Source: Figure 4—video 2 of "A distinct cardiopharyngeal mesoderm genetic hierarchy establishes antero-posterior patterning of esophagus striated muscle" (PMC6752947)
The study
The authors use mouse chimeras, mutants and cultured esophagus explants to test what the transcription factors Tbx1 and Isl1, and the receptor MET with its ligand HGF, do in the muscle progenitors of the esophagus.

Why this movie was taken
It is one of three explant time-lapses (DMSO control and two MET inhibitors). The esophagus comes from an E14.5 Isl1Cre;R26mT/mG embryo, was embedded in collagen with stomach and pharyngeal muscles attached, and was treated with 10 μM PF-0417903, an ATP-competitive MET inhibitor, added 30 min before imaging. Grey is membrane GFP, marking cells of the Isl1 lineage; coloured dots and lines are manual tracks of individual GFP+ cells, one colour per cell. Single panel; maximum projection of confocal planes, 10x objective, one image every 12–15 min. Clock in hh:mm, 00:00 to 15:00 (the text says 14 h). No scale bar or orientation label in the frames.

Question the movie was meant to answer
How do Isl1-lineage cells in the esophagus move and change over time when MET is inhibited?

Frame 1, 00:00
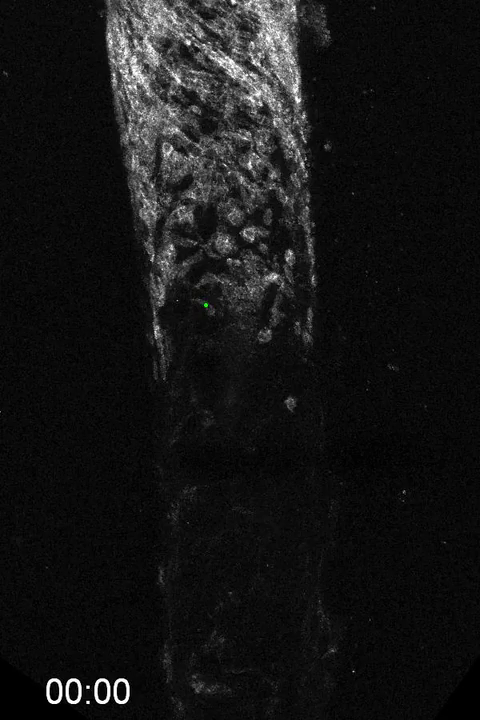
The developing mouse esophagus gets its striated muscle from Isl1-lineage progenitors of cardiopharyngeal mesoderm, which enter from the pharyngeal end and spread toward the stomach through a tube that already has a smooth muscle layer. Cre recombination leaves membrane GFP on permanently, so the signal reports ancestry, not current Isl1 expression or muscle differentiation. In other migrating muscle progenitors, such as those entering the limb, HGF from surrounding tissue activates the receptor MET and promotes detachment and motility. Here the MET kinase is blocked, to test whether the esophageal cells still need this signal to advance.

At the start, colonisation is only partial. GFP+ cells are densely packed at one end, presumably the pharyngeal one, where many are elongated and run obliquely as strands. Toward the front they thin into an open network of rounded, spindle-shaped and branched cells, with dark gaps where unlabelled tissue probably lies. Strands reach a little further along the flanks, one isolated cell sits ahead, and the tube beyond holds only faint, scattered signal of uncertain identity. The first tracked cell lies at this front. With only 30 minutes of inhibitor, this pattern mostly records migration before treatment; one frame cannot show whether movement has stopped.

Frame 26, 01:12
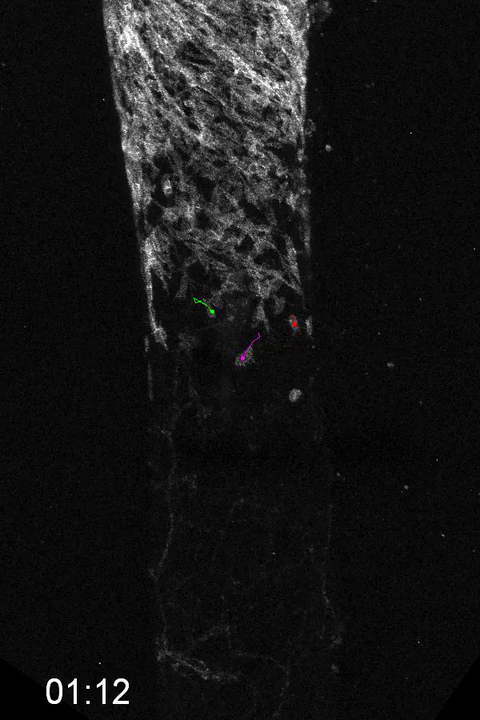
The Isl1-lineage cells are still motile about 100 minutes into MET inhibition, but their movement adds up to little advance. The magenta-tracked cell has pulled clear of the front and crawled obliquely toward the stomach over the last half hour. The green-tracked cell first doubles back, partly because the explant was still settling, then makes a short, mostly sideways run; the red-tracked cell barely shifts. The isolated cell ahead stays rounded and nearly in place. So the basic crawling machinery works without full MET activity, although residual signalling cannot be excluded.

Behind the front, many rounded cells give way to spread, angular ones touching through thin processes. This is probably recovery of adhesion after dissection and embedding, though a shift in focus contributes. Farther down, the faint signal now resolves into thin branching fibres, perhaps vagal axons, since vagal motor neurons also express Isl1.

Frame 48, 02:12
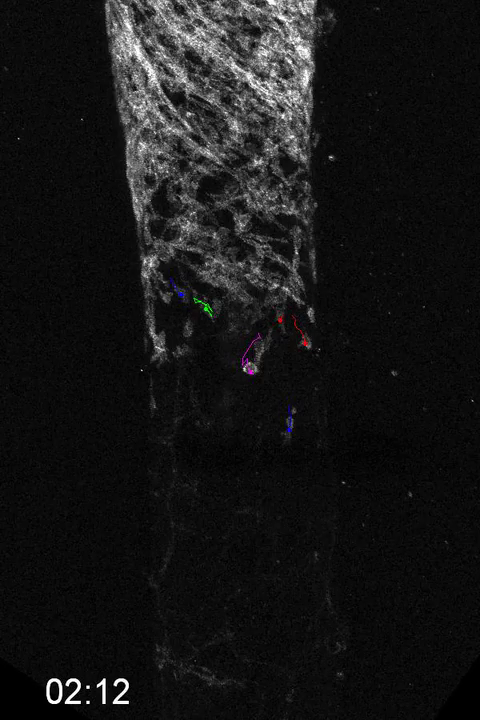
The Isl1-lineage cells keep crawling under MET inhibition, but each in its own direction, so the dense front still barely advances. The isolated cell ahead was not inert: it flattens, elongates sideways, then turns along the tube and moves toward the stomach in the second half hour. A flank cell (red) also moves that way, while the green-tracked cell shuttles back and forth with almost no net gain. The magenta-tracked cell slows after its early run, stays spread with short processes, then abruptly rounds up in the last frame, perhaps to divide or because it lost adhesion.

Individual cells can therefore still polarise and protrude; what seems weak is persistence in a common direction. A DMSO explant is needed to attribute that to MET.

Behind the front, contacts rearrange and the gaps change shape. Some cells there briefly become bright, smooth rings before blending back into the network within about half an hour, which fits mitotic rounding, though no daughter pair is clearly resolved.

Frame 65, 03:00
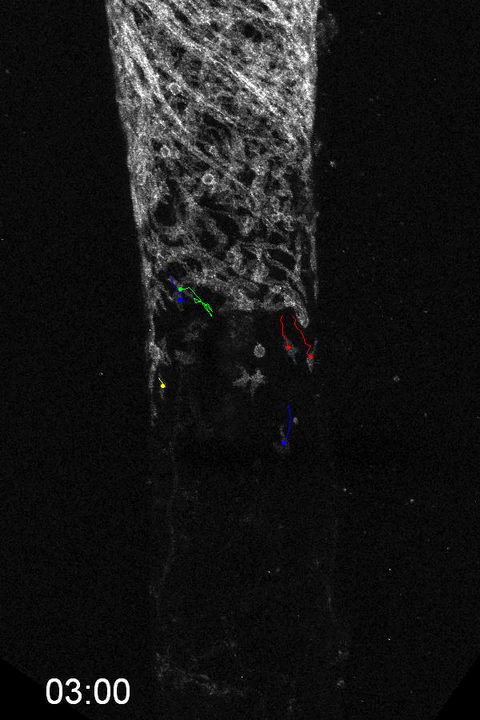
The Isl1-lineage cells keep crawling with MET blocked, but mainly a few along the flanks gain ground. Both red-tracked cells move toward the stomach, a newly tracked flank cell (yellow) shifts slightly that way, and the leading isolated cell slows, leaving behind a small bright fragment, perhaps membrane torn from its rear. The green-tracked cell reverses toward the pharyngeal end, so direction still varies from cell to cell.

The magenta-tracked cell did not detach: after rounding it broadens within about 12 minutes, then spreads into a star with several processes. Its track ends here, which fits division into two touching daughters, though simple respreading cannot be excluded. The elongated cell behind it then rounds up.

Behind the front, many cells round transiently, then spread back into a connected network. Bright rings deeper in the population suggest that proliferation continues. The main edge grows more continuous without advancing. Cohesion without advance could reflect weak MET-driven dispersal, but needs the DMSO comparison.

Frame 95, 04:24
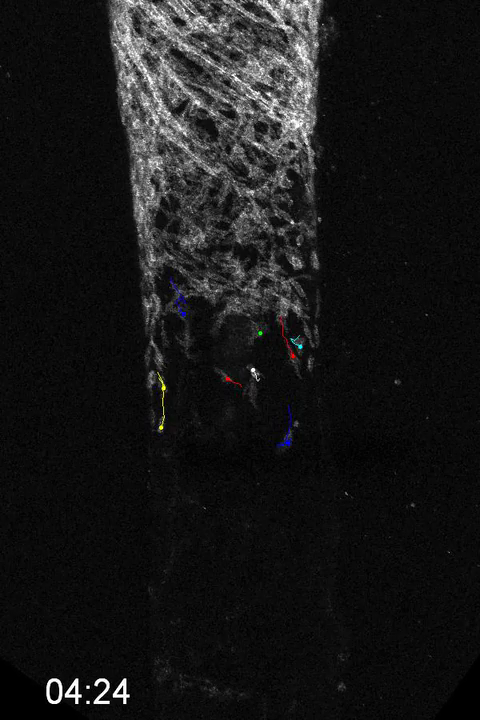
The Isl1-lineage cells keep dividing and crawling with MET blocked, yet the population gains little ground. Deep in the network, one bright ring becomes two small touching rings within 12 minutes and then blends back in, the clearest division so far. Another cell rounds at the main edge and gives way to a broader bright patch. The star left by the magenta-tracked cell resolves into two separately tracked cells that part company, strengthening the division reading: one heads obliquely sideways while the other loops near its origin.

Directed advance continues mainly along one flank, where the lower yellow-tracked cell runs toward the stomach after 03:36. On the opposite flank, one red-tracked cell rounds up and its track ends, its partner creeps forward, and a newly tracked cell shuttles. The leading isolated cell elongates but makes no net progress. Proliferation and protrusion thus persist, while sustained direction remains rare. Reduced MET signalling could explain this, but only the control can show it.

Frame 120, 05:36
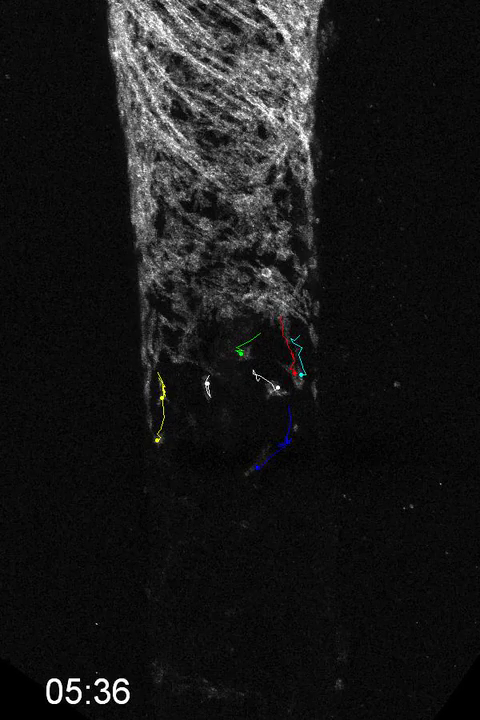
The Isl1-lineage cells crawl in short bursts separated by pauses under MET inhibition, so even productive runs rarely last. The leading isolated cell, stalled earlier, stays put until about 05:00, then moves obliquely toward the midline and stomach by nearly a fifth of a tube width before slowing by 05:24. One of the two presumed daughters runs sideways and forward over a similar period, then stops and spreads. The green-tracked cell makes its run earlier and stalls near the midline; a newly tracked cell (white) advances, then turns back. Because these directions and timings differ, explant drift cannot explain them all.

Advance is no longer mainly one-sided: the red- and cyan-tracked cells also gain ground, while the lower yellow-tracked cell slows. On the yellow-tracked side, the network extends strands into the gap ahead of it, gaining about a sixth of a tube width, a real but local advance. Across the midline, inside the dense population, a cell is a bright ring from about 05:12 to 05:36, probably in mitosis.

Motility and proliferation therefore persist; the weak point seems to be sustained polarity, which HGF–MET signalling might normally support.

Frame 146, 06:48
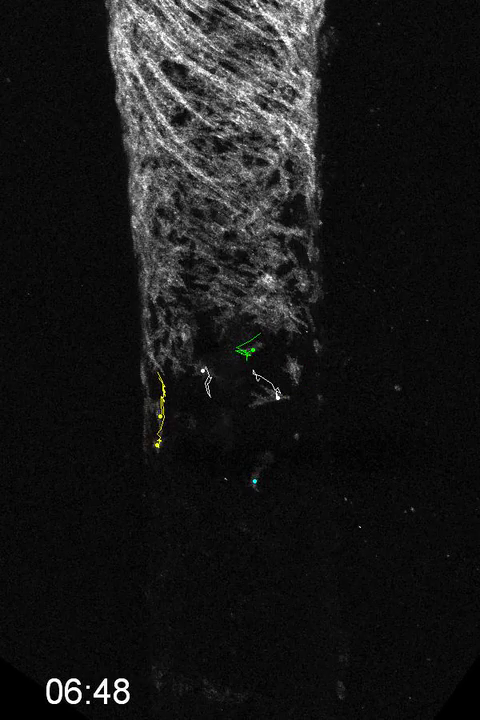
The leading Isl1-lineage cell probably divides here, showing that an advanced position and continued MET inhibition do not prevent proliferation. After its run it pulls in from an oblique spindle and is compact by 06:00; its track ends after 06:24. By 06:36 an elongated, two-lobed body has replaced it, and by 06:48 one lobe is newly tracked, with a fainter mass just behind. Two daughters would fit, though simple respreading remains possible.

The other scouts gain little. The upper yellow-tracked cell creeps toward the stomach while the lower one stalls; the green- and left white-tracked cells slip backward, and a long sideways process beside the right white-tracked cell forks with little net movement. The red- and cyan-tracked cells' gains end: their tracks stop where a rounded body appears, then a star-shaped spread patch.

The main front is stationary at the midline, but on the yellow-tracked side the network thickens and reaches about a tenth of a tube width farther. Behind the front, the bright ring persists until about 06:24, then becomes irregular, consistent with mitotic exit but without resolved daughters. Nearby central gaps narrow and more cells lie obliquely in line with the older strands, probably infilling and local alignment.

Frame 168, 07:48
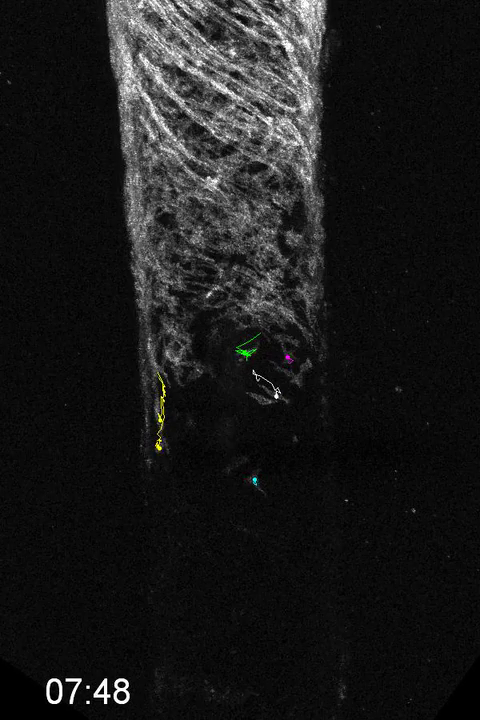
With MET blocked, the tracked Isl1-lineage cells ahead of the front are now almost stationary, although cells still reshape and probably divide. The yellow-, green- and remaining white-tracked cells mostly shift back and forth within about a cell length. The long sideways process beside the white-tracked cell broadens into a spindle of its own by 07:36–07:48, so it probably belongs at least partly to a second cell.

The leading cyan-tracked cell edges forward, then slips back. The faint mass behind it separates as a thin body lying sideways, strengthening the reading of two daughters. Nearer the front, the star-shaped patch resolves by 07:12 into several cells. One rounds into a clear ring at 07:24, becomes oval by 07:36 and shows two lobes by 07:48, the time course expected of a dividing cell, though a neighbour touching it could mimic the second lobe.

The left white track ends as nearby network cells extend toward its last position; that cell probably rejoined them. The main front is still stationary at the midline, while the flank network beside the yellow tracks keeps thickening. Behind the front, contacts and gaps keep remodelling. One older oblique strand now seems to end in a bright knot, perhaps from local contraction or rounding, though a focus change could also hide its continuation.

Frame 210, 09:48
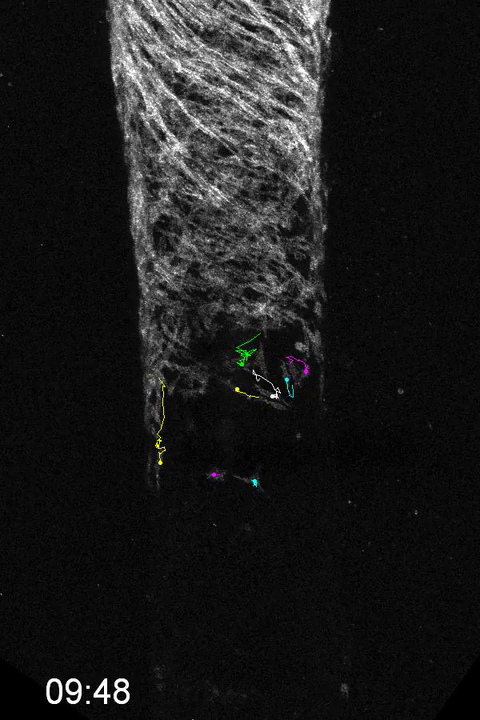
The Isl1-lineage cells ahead of the front separate from one another more than they advance, so motility under MET inhibition still disperses cells but colonises little new territory. The thin body behind the leading cyan-tracked cell crawls sideways and gains its own magenta track by 09:24, while the cyan cell holds its place. A fine process seems to link them, strengthening the daughter reading. The second body beside the white-tracked cell gains a yellow track and slides away sideways while the white cell barely moves. Nearer the front, a magenta-tracked cell makes one short run toward the flank, and a new cyan-tracked cell moves forward, then reverses. Close by, a cell is a bright ring at 09:24–09:36 and two-lobed at 09:48, probably dividing. Only the lower flank cell edges stomachward, late on.

The front itself stays put. Behind it, more cells lie in oblique rows, and the strand that seemed to end in a knot extends past it from 08:00, arguing against lasting contraction. Alignment, perhaps an early step toward muscle fibre organisation, thus seems separable from advance.

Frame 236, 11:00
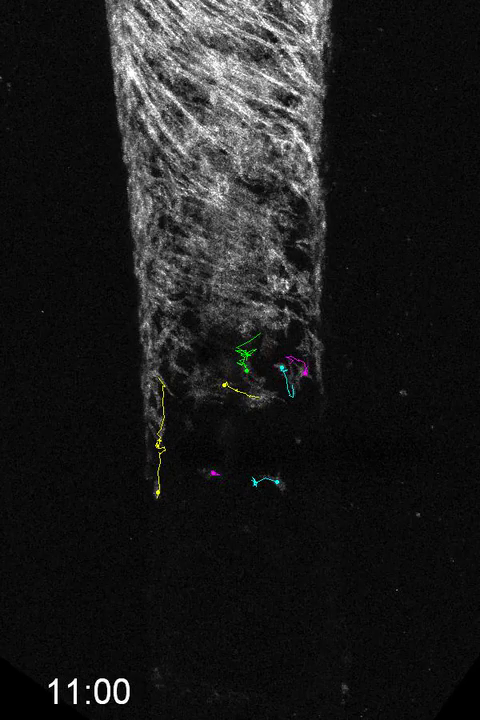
The Isl1-lineage cells still advance in brief bursts late in MET inhibition, and the longest run again follows the flank. The flank cell (yellow) continues the run it had just begun, passes the level of the isolated pair by about 10:24, then stalls and slips back slightly. Tissue at the tube's edge perhaps guides it. The presumed sisters separate further: the leading cyan-tracked cell waits until after 10:24, then runs sideways, while its magenta partner stays put. Nearer the front, another cyan-tracked cell retreats and the second yellow-tracked cell slides sideways, so direction remains uncoordinated.

Behind the main front, which barely advances, rounded gaps enlarge beside one flank and another dark gap opens nearby. This weakens my simple infilling account; cells are probably redistributing as they align and change contacts. Ahead of the front, a cell beside the green track rounds into a ring at 10:00 and stretches out again by 10:24. Two rings at the main edge at 10:48, and others deeper, suggest continuing mitosis without resolved daughters. The hazy centre at 11:00 appears abruptly, so it is probably blur, not loss of strands.

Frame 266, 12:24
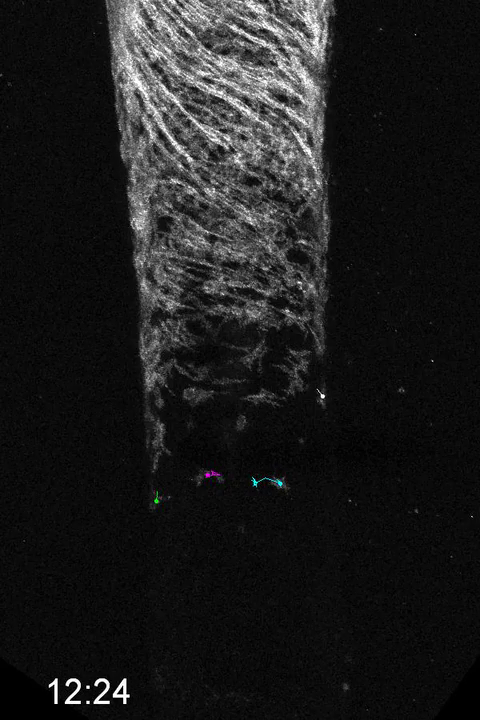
The Isl1-lineage cells now put more change into alignment and contact than into advance, still under MET inhibition. The presumed sisters hold their places; the magenta-tracked one stretches sideways on two processes. The flank cell gains less than a cell length, although its track is replaced by a new one (green) near 11:48; division is possible, but no daughters resolve. Nearer the front, tracks end as cells join a loose, branched network. From its leading row a process reaches toward the stomach from 11:36, and by 12:12–12:24 a compact cell lies isolated just beyond, so one cell has probably detached. On the flanks, spread cells thicken the column behind the green-tracked cell, and a new white-tracked cell edges forward.

The dense front itself stays put. Behind it, strands sharpen into oblique, near-transverse rows, perhaps an early muscle layer pattern. The haze at 11:00 clears within 12–24 minutes, confirming blur. Some recent gaps break up or narrow, but a rounded one beside the flank is still open at 12:24, so remodelling is uneven. A ring visible at 11:24 blends back by 11:36, consistent with continuing mitosis.

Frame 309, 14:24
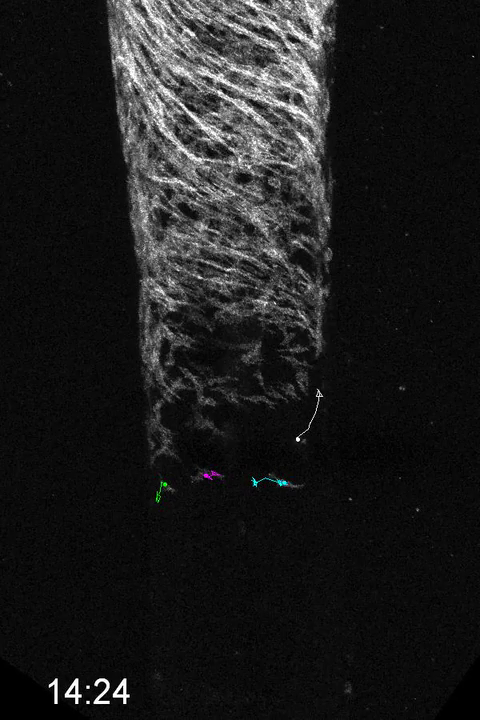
With MET inhibited, an Isl1-lineage cell makes one of the longest late runs, but its neighbours do not follow. The white-tracked cell hesitates at the flank until about 13:12, moves quickly toward the stomach by 13:36, slows, then veers toward the midline. This fits a burst of polarity, perhaps guided at first by the tube's edge. Meanwhile the green-tracked cell on the opposite flank turns back toward the pharyngeal end and inward. The presumed sisters stay almost still, although the cyan-tracked one stretches sideways.

The detached cell near the midline stays free for about an hour but goes nowhere far: it elongates, turns across the tube by 13:00–13:12, and by 13:36–13:48 meets a strand growing out from the network. By 14:24 the two form one continuous branch. Detachment is therefore possible without full MET activity, but here it is brief and ends in renewed contact.

The dense front still holds. A ring there at 13:00–13:12 gives way to an irregular body by 13:36, consistent with mitosis. Farther back, oblique strands lengthen and curve into near-transverse rows, so alignment continues. The rounded gap beside one flank persists and others open near it.

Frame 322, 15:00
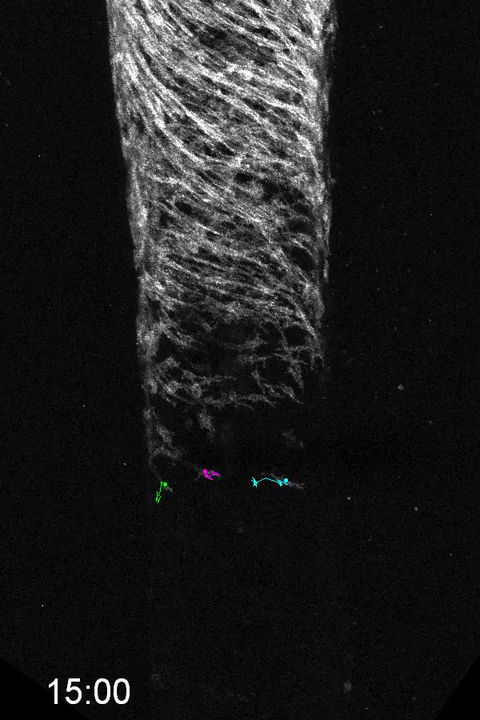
The Isl1-lineage cells end 15 hours with MET blocked still reshaping, but with almost no further advance. The white-tracked cell's burst is over: its track stops after 14:24, its body looks compact at 14:36, and by 15:00 a broader, irregular body lies at the same place. It probably stopped and respread; division is possible, but no daughters resolve. The presumed sisters and the green-tracked flank cell barely shift. The branch near the midline shortens into a compact body joined to the leading row by little more than a thin tie, and a process from the flank column reaches toward the magenta-tracked sister at 14:48, so contacts keep being made and loosened without carrying the population forward.

Behind the stationary front, an oblique strand near one flank becomes longer and more continuous, while a gap opens where a ringed cell stood at 14:24, so contacts and alignment keep changing together.

Over the whole movie, crawling, probable division and alignment outlast inhibition, whereas sustained, shared direction toward the stomach does not appear. That fits a MET requirement for effective colonisation, but attributing the defect to MET still needs the DMSO explant.

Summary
Isl1-lineage progenitors enter the esophagus from the pharyngeal end and must spread toward the stomach to build its striated muscle. HGF–MET signalling is a candidate drive for that spread.

With MET inhibited, the cells remain active. At 00:00 they form packed strands behind an open network of rounded and branched cells, with one isolated cell ahead. By 03:00 most have spread into a connected mesh, and several scouts crawl in short, differently directed runs. The isolated leader probably divides at 06:00–06:48, and its presumed daughters separate sideways by 11:00. The longest runs toward the stomach follow the flanks, around 03:36–04:48, 09:24–10:36 and 13:12–13:36, then stop or turn.

The dense population's edge creeps about 0.2 tube width in the first seven hours and then stops; at the midline it hardly moves. Some of this is the tissue itself sliding, which the other explants also show. A loose branched network fills in ahead of it by roughly 0.4 tube width, first on one flank (about 04:48–09:00), then on the other (about 10:30–11:30). The leading cells end less than half a tube width beyond where the isolated cell began. Most of the distal tube stays uncolonised.

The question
When MET is inhibited, Isl1-lineage cells still protrude, crawl, probably divide, rearrange contacts and align, but they colonise little new territory. The scouts at 15:00 lie no farther than about the leader's position at 06:48.

The paper's DMSO explant gives the comparison. Over 14.5 h its dense edge advances about 0.6 tube width, and its leading cells end up well over a tube width ahead. One tracked cell covers nearly a tube width in just over 3 h; here the farthest-travelled tracked cell needs more than 7 h, with a long stall, to cover about half. Control cells also loop, turn sideways and reverse, so erratic direction is not itself a sign of MET loss. What differs is how far a run carries a cell and whether the population follows. The explant given the second inhibitor, MGCD-265, also advances little, which favours MET as the cause.

This is one explant per condition. The control starts less colonised, and no movie shows that MET is blocked. In cultured diaphragm progenitors, another MET inhibitor lowered speed and displacement without changing the dividing fraction (PMC9514848), in line with what is seen here.

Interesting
1. Strands behind the front align without matching advance. In the tissue just behind it, the shared orientation strengthens more than threefold between about 04:00 and 15:00, while the mean direction turns from about 60° to under 30° from transverse. Muscle patterning may need less MET activity than colonisation does. I am confident of the alignment, less of its meaning: near-transverse strands also appear in the other two explants, and the control's comparable region is colonised later. Compare strand angle at equal time after colonisation, and stain for myosin and smooth muscle.

2. Far-forward cells probably divide, and the leader's presumed daughters then separate across the tube (06:00–11:00). Other rings ahead of the front become two-lobed (07:24–07:48, 09:24–09:48). Division might reset polarity or interrupt advance. I am moderately sure of division and unsure of its effect. Use a nuclear reporter and compare run direction before and after mitosis, with and without inhibitor.

3. Thin fibres in the distal tube at 03:00 are almost gone by 06:48, while the dense network stays bright. They also fade in the DMSO explant, whose cells advance anyway, and more slowly with MGCD-265. The fading is therefore neither specific to MET inhibition nor enough to stop colonisation. If they are vagal axons cut at dissection they may be degenerating, though bleaching or focus could contribute. Stain for neuronal tubulin at several times.

